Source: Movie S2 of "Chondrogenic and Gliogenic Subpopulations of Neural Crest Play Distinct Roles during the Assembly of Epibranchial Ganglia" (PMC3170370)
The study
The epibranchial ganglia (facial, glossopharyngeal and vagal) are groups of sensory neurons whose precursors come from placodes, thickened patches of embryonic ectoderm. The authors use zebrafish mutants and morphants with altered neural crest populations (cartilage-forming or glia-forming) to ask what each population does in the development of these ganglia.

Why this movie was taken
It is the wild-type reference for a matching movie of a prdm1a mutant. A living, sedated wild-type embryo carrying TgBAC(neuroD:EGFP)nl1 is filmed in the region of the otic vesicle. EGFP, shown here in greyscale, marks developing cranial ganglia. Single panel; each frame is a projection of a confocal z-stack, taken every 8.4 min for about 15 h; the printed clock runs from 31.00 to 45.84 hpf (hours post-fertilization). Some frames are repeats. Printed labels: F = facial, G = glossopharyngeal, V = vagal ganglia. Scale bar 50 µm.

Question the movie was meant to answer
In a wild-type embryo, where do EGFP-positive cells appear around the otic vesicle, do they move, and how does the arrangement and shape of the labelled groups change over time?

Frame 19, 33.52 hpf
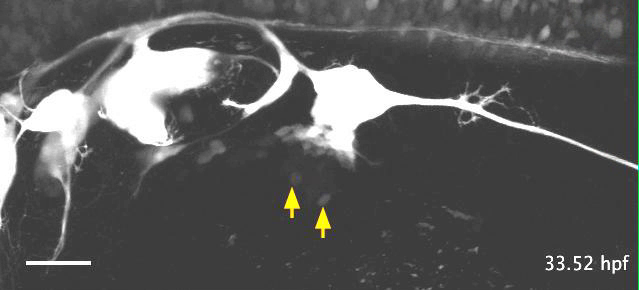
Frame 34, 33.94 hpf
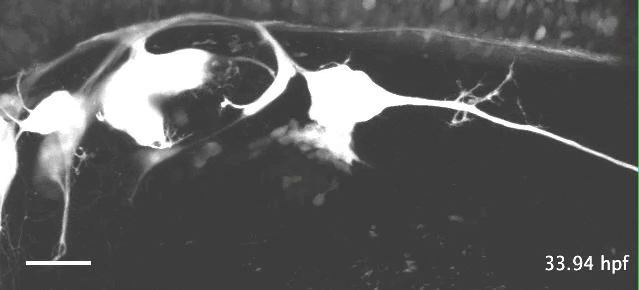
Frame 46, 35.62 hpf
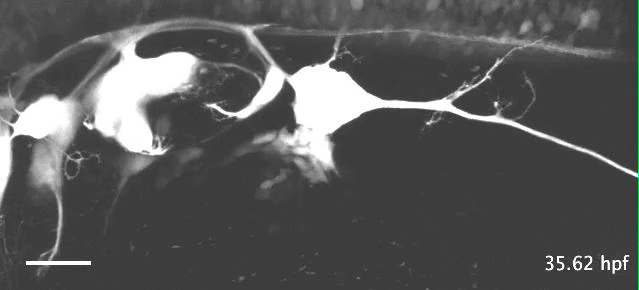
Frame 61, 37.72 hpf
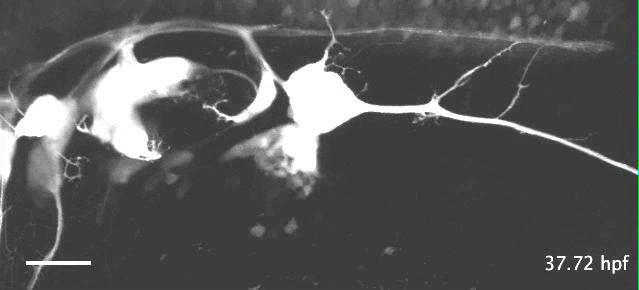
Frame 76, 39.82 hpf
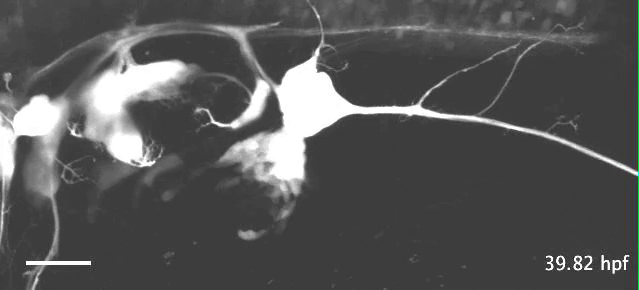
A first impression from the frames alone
In both pairs the rear cell enters first and the front cell follows, whatever their brightness. Frames: in the first pair the rear cell moves in mostly at 34.2-34.8 hpf and the front one only makes contact at about 35.9-36.3. In the deeper pair the rear cell stretches and rises from about 38.4-38.8, while the front cell turns and is drawn in at about 40.1-40.5. The lag is between one and two hours both times. In the deeper pair the front cell is conspicuous and bright while still waiting, so reporter level does not seem to set departure time. Inference: the rear cell may have earlier access to a path (crest, basal lamina gap or an existing axon) and the front cell may need contact with it. The rear cell's shorter route to the ganglion is a simpler explanation.

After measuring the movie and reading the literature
Rear cell first, then front cell, two groups
In one zebrafish embryo, two successive small groups of future vagal sensory neurons each sent their rear cell into the growing ganglion before their front one, but each group also held an overlooked dim cell, and no simple rule of brightness, distance or contact explains both groups.

What cannot be tested comes first. The movie is one embryo, one label and a flattened z-stack, and no other movie of the paper shows matching wild-type groups at this stage. Ablation and three-dimensional tracking would be needed for any cause.

The vagal ganglion grows by taking up single labelled cells from below. In two of two low groups the rear cell joined before the front cell: 34.36 against 35.90 hpf in the first, 39.68 against 39.96-40.10 in the deeper one. The order is therefore real for these groups. By chance alone it would happen one time in four, and a later, uncertain event looks front-first.

Three parts of the first reading need correction. The lag in joining is 1.5 h in the first group but only 0.3-0.4 h in the second; about 1.2 h separates only the start of movement there. The groups are not pairs: a dim cell follows the first front cell, and another lies between the deeper two and rises beside the rear one. And 'whatever their brightness' holds in one group of two. In the first, the rear cell was labelled earlier, was brighter and went first. In the deeper group the front cell was labelled earlier and was brighter, yet went last.

The shorter-route explanation also holds in one group of two. The deeper rear cell was nearer the ganglion, 21 against 36 µm, but the first rear cell was farther than its front neighbour until about 34.2 hpf. Depth could change this.

Contact fares no better as a trigger. The first front cell takes its own path into another part of the ganglion. In the deeper group the front cell finally rises along the line of the middle cell's process, as the tail of a file. But at the lowest threshold front and middle cells already seem joined at 38.14-38.70 hpf, then separate, over an hour before the front cell leaves. So moving in file is seen once, and contact-dependent departure is not supported.

The best reading is that each cell enters according to local conditions, often along a neighbour's path, with rear-first an outcome in two groups and not an established rule. The source paper describes upregulation and dorsal movement and arrows the first pair, but not the order; all its figures and its table were opened and none plots it. Strings of placodal neurons with backward processes are known from chick trigeminal placode (PMC3115907). What remains new is small: a bright, early-labelled cell that enters last, seen once.

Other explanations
(a) Chance order: two groups, probability 1/4 for rear-first twice; 1/2 for the same order either way. Not excluded; about 30%. (b) Shorter route as the only rule: fits pair 2, fails in projection for pair 1; depth unseen. About 10%. (c) Earlier/brighter cell goes first: fits pair 1, fails pair 2. About 5%. (d) Front cell needs contact with the rear cell: pair 1 shows no such contact; pair 2 contact is with M2 and comes too early to be a simple trigger; a requirement for contact without timing control is not excluded. About 5%. (e) Special access for the rear cell (matrix gap, crest, axon): untestable, no label. (f) Rear-to-front maturation wave: onset is rear-first in group 1 but front-first in group 2, against. (g) Artefact: repeats f20-31 allowed for; drift moves both cells together; saturation hides exact entry, hence the threshold sweep; overlap in projection could mimic joining, though R1, F1, R2 and F2 all stretch towards the ganglion first.

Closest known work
PMC3115907 (passages opened), nearest: chick trigeminal placodal neurons exit singly or as strings through common openings and send processes forwards and back to the ectoderm 'from which more cells follow'. Same: file movement, backward process, followers. Differs: chick, trigeminal, no front/rear order or reporter comparison. PMC10651105 (passages opened): zebrafish statoacoustic neuroblasts are directed by pioneer neurons; migration does not need permanent contact. Differs: otic, pioneers from outside the placode. PMC3866233 (passages opened): neurog1 cells at the dorsal aspect of linear Pax2a arrays at 36 hpf; no order; cites a crest-corridor study (Freter et al. 2013) that my search did not return. PMC3170370 (opened): source. Left as new: rear-first order in two groups and one bright cell that enters last.

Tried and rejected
Distance-only rule: fails pair 1. Brightness-only rule: fails pair 2. Rear-cell contact needed: no support in pair 1. My own earlier idea that M2's trailing process triggers F2: run as a test and not supported, because apparent contact exists at f64-68 and is lost before F2 leaves. Third late event: front-first in appearance, but the small object may not be a cell. Mutant: no comparable pair. Global phase-correlation registration was unreliable because the saturated masks change shape, so distances were measured within each frame. Values contaminated by printed arrows (f31) ignored. Whole-sheet parts of the cell tracking are by eye.

